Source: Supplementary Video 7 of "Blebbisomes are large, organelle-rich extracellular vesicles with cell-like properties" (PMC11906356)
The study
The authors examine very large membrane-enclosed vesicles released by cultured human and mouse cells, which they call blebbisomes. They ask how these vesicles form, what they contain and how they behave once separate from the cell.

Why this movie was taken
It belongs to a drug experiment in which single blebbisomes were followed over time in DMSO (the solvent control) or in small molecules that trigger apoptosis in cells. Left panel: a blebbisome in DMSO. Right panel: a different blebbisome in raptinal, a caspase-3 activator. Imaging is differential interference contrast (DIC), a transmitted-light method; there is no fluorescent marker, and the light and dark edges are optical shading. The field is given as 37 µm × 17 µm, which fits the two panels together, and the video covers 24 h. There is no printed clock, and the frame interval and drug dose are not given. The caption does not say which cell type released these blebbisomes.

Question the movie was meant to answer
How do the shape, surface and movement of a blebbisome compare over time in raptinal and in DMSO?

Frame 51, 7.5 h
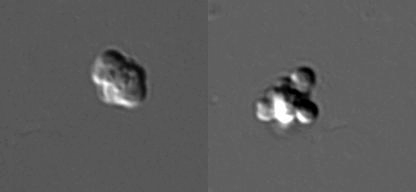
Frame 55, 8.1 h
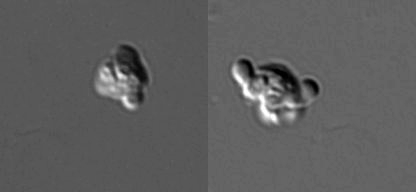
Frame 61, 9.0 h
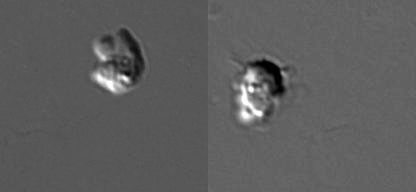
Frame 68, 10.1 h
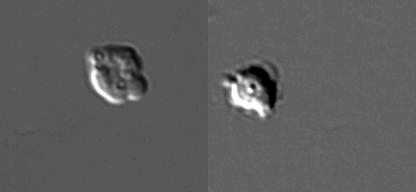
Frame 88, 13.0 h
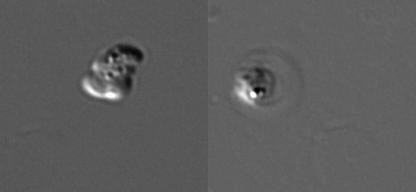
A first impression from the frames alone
The blebbisome fails in steps: it draws in, rounds up, then abruptly loses contrast and leaves a ghost. Frames: the raptinal blebbisome goes from a compact, rough body (9.0-10.1 h) to a smooth, dense sphere about 4.6 µm across (10.5-10.9 h). In the next distinct view it is a low-contrast granular remnant inside faint rings. No later view shows a bleb cycle. Known: apoptotic cells can shrink and then become secondarily necrotic, and DIC contrast falls when dense cytosol leaks out or is diluted. Inference: a fragment that presumably has no nucleus may carry enough machinery for ordered death ending in loss of its barrier. Energy collapse or spontaneous rupture could look the same, and there is only one blebbisome per condition.

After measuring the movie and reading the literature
A drugged blebbisome rounds up, then empties
After about ten hours in raptinal, one large cell-derived vesicle shrank, became round and within about half an hour lost most of its optical contrast, leaving a granular remnant in a faint envelope; the paper's caption already calls this loss of membrane integrity, and two bodies in a film with no named drug ended in a similar way.

No test of membrane leakage or caspase activity exists for this event, and none can be run on the movie. What follows is one blebbisome in raptinal and one in DMSO.

The first reader saw a real event. The movie holds 49 distinct views about half an hour apart, padded with repeats. Between about 8 and 10.4 h the raptinal blebbisome withdraws its protrusions, its area falling from 35 to 21 µm2, and reaches its smallest, roundest state before collapse. In the next view its contrast is down at least 61% and never returns. The DMSO blebbisome never shows such a step: its view-to-view ratio stays at 0.84-1.26, against 0.38 here. It does become just as round at times and survives, so rounding alone is not a sign of death.

Focus is not the cause: a scratch on the same substrate and the granules of the remnant stay sharp. Around the remnant is a very faint outline, about 6-7 µm in the three views where it could be fitted, which keeps changing shape. I read it as a dilute membrane envelope; some inner rings may be optical.

The likely biology is ordinary lytic death: contraction, barrier failure, loss of soluble cytosol, debris left behind. Nucleated cells do much the same. Barrier failure is inferred.

That raptinal drove an ordered, caspase-run programme here is weaker. In Video 8, the purified-blebbisome film with no drug named, at least two of roughly 30 bodies also collapse. One becomes rounder, then loses 58% of its contrast between two views. The other is a round granular body that gives way to a dimmer remnant with faint loops. Neither draws in strongly beforehand, and neither is proved to be a blebbisome, but similar collapses clearly occur without a named drug. Some DMSO blebbisomes die too, though fewer than in raptinal. I lowered the probability of a raptinal, caspase-run death to 0.4.

The source paper already owns the main finding: its caption points to the loss of membrane integrity, Fig. 1i uses it as time of death, and the text concludes that blebbisomes can go through apoptosis. What remains is descriptive: the draw-in, the rounding and the lasting envelope, in one object. The Discussion says dying blebbisomes do not round up and float away; this one rounds up but stays, a small qualification.

Lysis of large apoptotic vesicles through NINJ1 is known, as is caspase-3 and gasdermin-E ballooning, which raptinal can trigger. Dye entry and soluble-protein loss, with and without a caspase inhibitor, filmed faster, would decide.

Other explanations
(1) Energy failure or spontaneous rupture without caspases: same look; supported by 2 collapses in Video 8 and deaths in DMSO and FCCP; against, raptinal survival is lower as a group (about 0.37 against 0.85 at 24 h, read from plot). About 0.45. (2) Gasdermin-E or NINJ1 lysis: a mechanism within either explanation, untested; precedents in checks. (3) Defocus or lifting: scratch contrast and edge sharpness unchanged. About 0.03. (4) A dense part floated away between views: the remnant stays in place and the envelope is there at once, but half-hour sampling cannot exclude it. About 0.06. (5) Rings are only diffraction fringes: outline is offset and changes shape, though the fit held in only 3 of 27 views and inner rings may be fringes. About 0.15 for the rings alone. (6) Splice or display change: background median 97 before and after, scratch continuous. About 0.01.

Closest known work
Nearest: PMC11906356 (source, opened): the same event, captioned and used as the death criterion. Left over: the draw-in and rounding before it and the lasting faint envelope, in one object. PMC12401683 (opened): large apoptotic bodies lyse within hours through NINJ1, tested by dextran and LDH; those come from already apoptotic cells. PMC6994697 (opened): in nucleated cells shrinkage, rounding and blebbing precede a steep mass fall. PMC5216131 (opened): caspase-3 cuts gasdermin E and blebbing turns to ballooning in nucleated cells. PMC11335860 (opened): raptinal can cause apoptosis or gasdermin-E pyroptosis. PMC12540046 and PMC12905855 (opened by search terms): blebbisome commentary and large-vesicle review; no blebbisome death sequence in passages returned. PMC10858176 (abstract only): raptinal also blocks PANX1.

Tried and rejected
Standard circularity did not detect rounding (about 0.7); radius variation with thin processes stripped did, but the DMSO body reaches the same values. Ring fitting held in 3 of 27 views. Dry mass was not attempted because DIC is clipped. The automatic drop finder in Video 8 missed body B; I found B by eye in the crops, so 2 is a minimum. Two other finder sites were a moving blebbisome and a flat object that changes contrast with orientation. Several Video 8 bodies simply leave their crop and are not counted. Searches for classic enucleated-cell apoptosis papers found no open match.

